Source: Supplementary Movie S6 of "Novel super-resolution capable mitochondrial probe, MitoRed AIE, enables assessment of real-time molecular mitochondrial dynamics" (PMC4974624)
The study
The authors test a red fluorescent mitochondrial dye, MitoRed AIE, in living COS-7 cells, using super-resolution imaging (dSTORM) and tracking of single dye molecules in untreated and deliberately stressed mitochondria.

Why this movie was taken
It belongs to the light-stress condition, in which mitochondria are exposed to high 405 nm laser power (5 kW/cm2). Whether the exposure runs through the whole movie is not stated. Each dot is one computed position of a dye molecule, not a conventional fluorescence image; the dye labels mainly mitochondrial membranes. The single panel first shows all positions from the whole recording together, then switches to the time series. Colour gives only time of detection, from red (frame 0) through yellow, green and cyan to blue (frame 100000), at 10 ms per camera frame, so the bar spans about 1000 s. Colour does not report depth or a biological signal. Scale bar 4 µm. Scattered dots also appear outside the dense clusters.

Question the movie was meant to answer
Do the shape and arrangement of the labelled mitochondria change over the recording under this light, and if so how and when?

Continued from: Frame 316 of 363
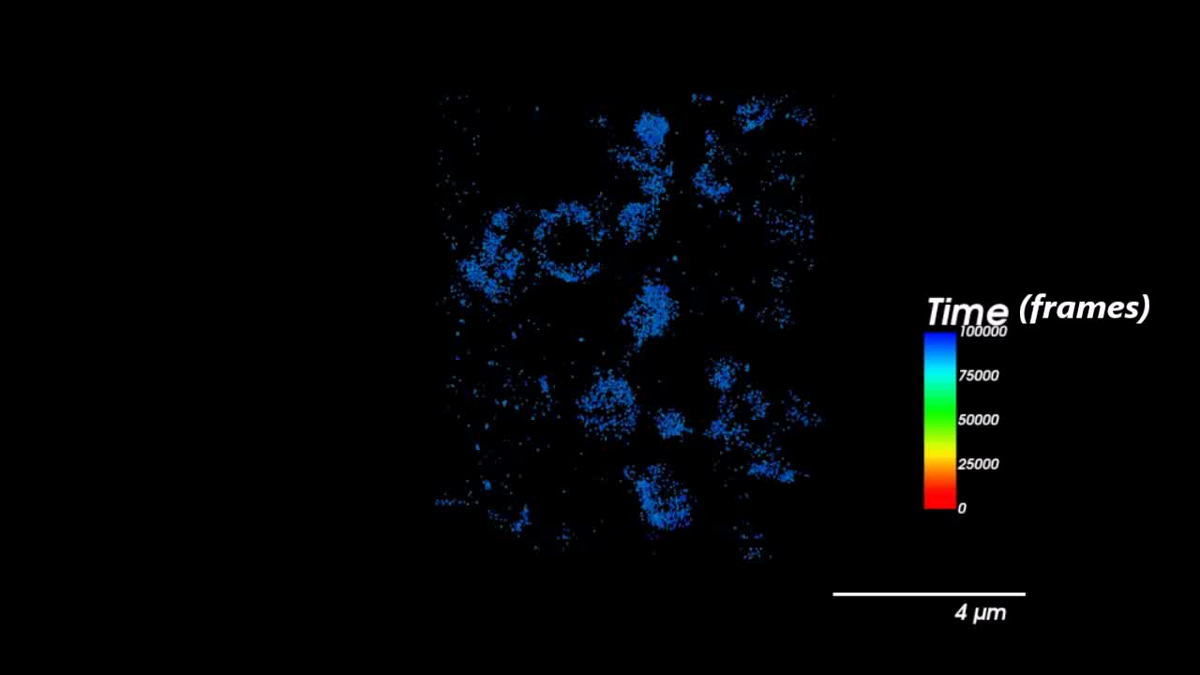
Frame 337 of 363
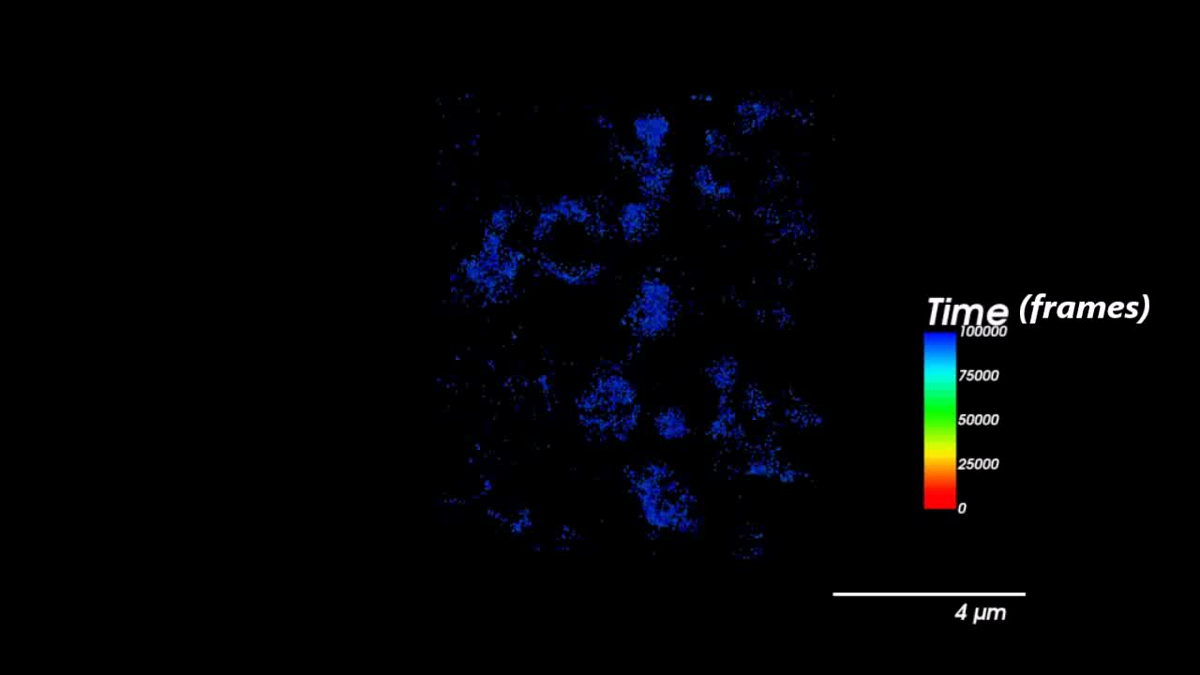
The central mitochondrion is becoming a blunter oval as sampling approaches the end of the recording, roughly 950 to 1000 s. Its lower tail empties over successive slices while the body stays dense, and the trail to its lower neighbour falls to almost nothing. Its length drops to about 1.2 µm and its width stays near 0.8 µm, so its outline has not grown: membrane has probably drawn into the body as tension or a thin connection was lost. Separation of the two is now likelier than before, but this link has faded and returned, and a thin neck offers few dye sites. The foot of the upper central chain also becomes more compact and separates from the body above, as it has done reversibly before.

The upper left hollow keeps its centre clear, with arch and crescent still apart on both sides, as expected of two bent neighbours. The leftmost mitochondrion stays short and rounded, and its hook has become hard to follow. The lowest mitochondrion's empty patch shrinks as detections appear along its right side. Fine detail inside the bodies is uncertain here because these last slices are strongly compressed. Late changes remain local, with no general ballooning.

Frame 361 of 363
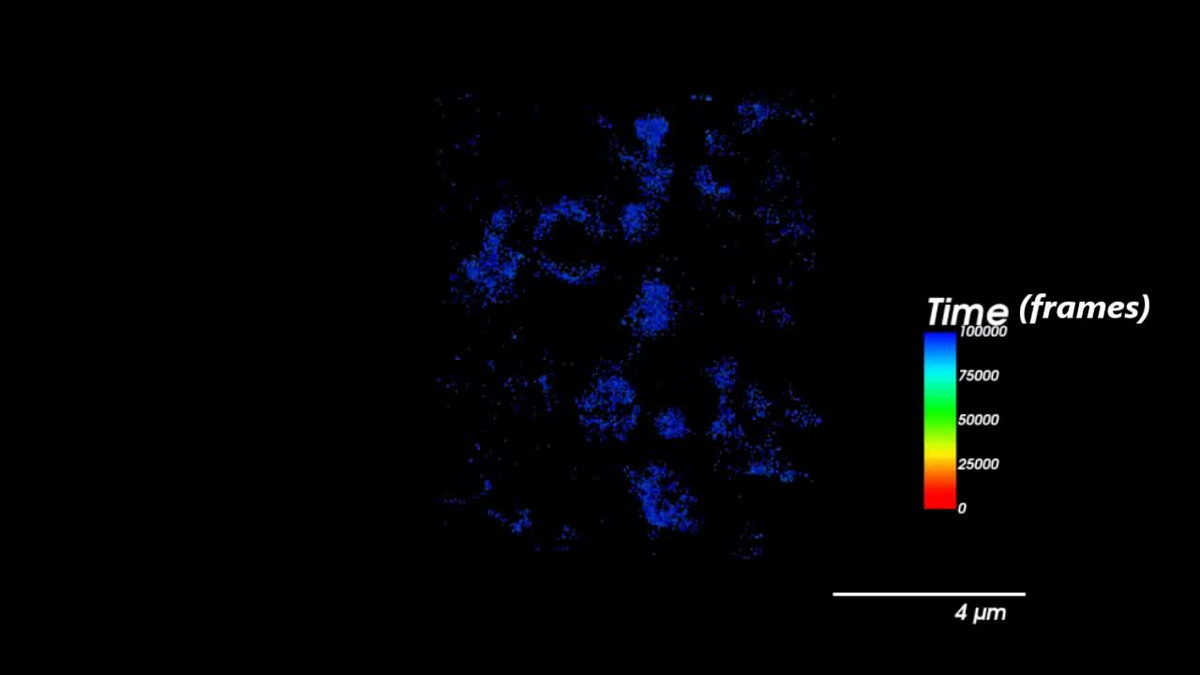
The mitochondria show no further change: the last slice, near 1000 s, is simply being held, so this stillness does not show that remodelling has stopped.

The endpoint favours local rounding over collapse of the whole network. The central mitochondrion began as a slanting rod about 0.6 by 1.4 µm and ends as an oval roughly 0.8 by 1.2 µm. Its lower neighbour went from about 0.8 by 1.9 µm to a near circle 1.2 µm across, and the leftmost body from about 0.95 by 1.8 to 1.05 by 1.2 µm. In all three the gain in width is paid for by loss of length, so the projected area hardly grows or even falls. That is what relaxation towards a sphere would produce; matrix swelling may add to it but is not required, and depth and volume are not measured. Almost no detections remain between the central mitochondrion and its lower neighbour, so they may have separated, though a thin neck could be missed.

Arch and crescent remain separate around a clear centre, fitting two bent neighbours. Oxidative damage from the violet light is a plausible driver, but without an unexposed comparison here, ordinary mitochondrial dynamics could contribute.

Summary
Mitochondria balance membrane tension, fission, fusion and matrix water content. Violet light can disturb this balance through reactive oxygen species, as known from other work; neither these nor membrane voltage is measured here. In the earliest slice (roughly the first 100 s), slender oblique mitochondria lay beside compact ones, several joined by thin bridges. By about 135 to 210 s the bridges had thinned, and the upper left chain had parted from the foot of the upper central chain. The lowest large mitochondrion and that foot then rounded, partly reversibly. The main rounding came later: from about 600 to 950 s the central rod's lower neighbour widened from about 0.85 to 1.1 µm or more and became nearly circular, the leftmost mitochondrion shortened from about 1.7 to 1.2 µm, and an arch and crescent came to border a clear hollow. Near 950 to 1000 s the central mitochondrion lost its tail and nearly all detections linking it to its neighbour. Most mitochondria kept their places.

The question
Yes for shape; arrangement largely persists. Frames 52 and 361 show three long mitochondria becoming shorter and wider with little or no gain in projected area; frames 142 to 169 show the early loss of bridges, and 259 to 316 the main rounding. Change is gradual and uneven. This fits the authors' title for the movie, light-induced fragmentation, but contraction of separate mitochondria is clearer than fission, since sparse sampling can hide a thin neck and the leftmost neck faded and returned. Swelling is possible but not required, and volume is unmeasured. In the paper's separate 500 s recording with the same dye (Movie S2), many mitochondria stay elongated while some move, but it is another cell and its light dose was not checked, so this movie alone cannot attribute the changes to 405 nm light.

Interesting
First, rounding happens by shortening (frames 259, 289, 316, 361). In cultured cells whose mitochondria lose their voltage, tubules shorten into indented spheroids without fission or typical matrix swelling (PMC5762872), so voltage loss is a candidate. The shortening is secure; its cause is a guess. A voltage sensor with a matrix-volume marker would test it.

Second, the upper left arch and crescent bend around a hollow (frames 157, 289, 316, 361). The clear centre is secure; gaps on both sides at the end favour two bent neighbours over one curled or indented mitochondrion. Three-dimensional imaging with outer-membrane and matrix markers would distinguish these.

Third, the small compact mitochondrion beside the rounding lower neighbour stays about 0.5 by 0.6 µm throughout, less than 1 µm away. It argues that the widening is not a blurring of the whole map. It may have rounded beforehand, or differ in voltage or antioxidant capacity. Pre-exposure imaging with redox sensors, compared with unexposed cells, would test this.

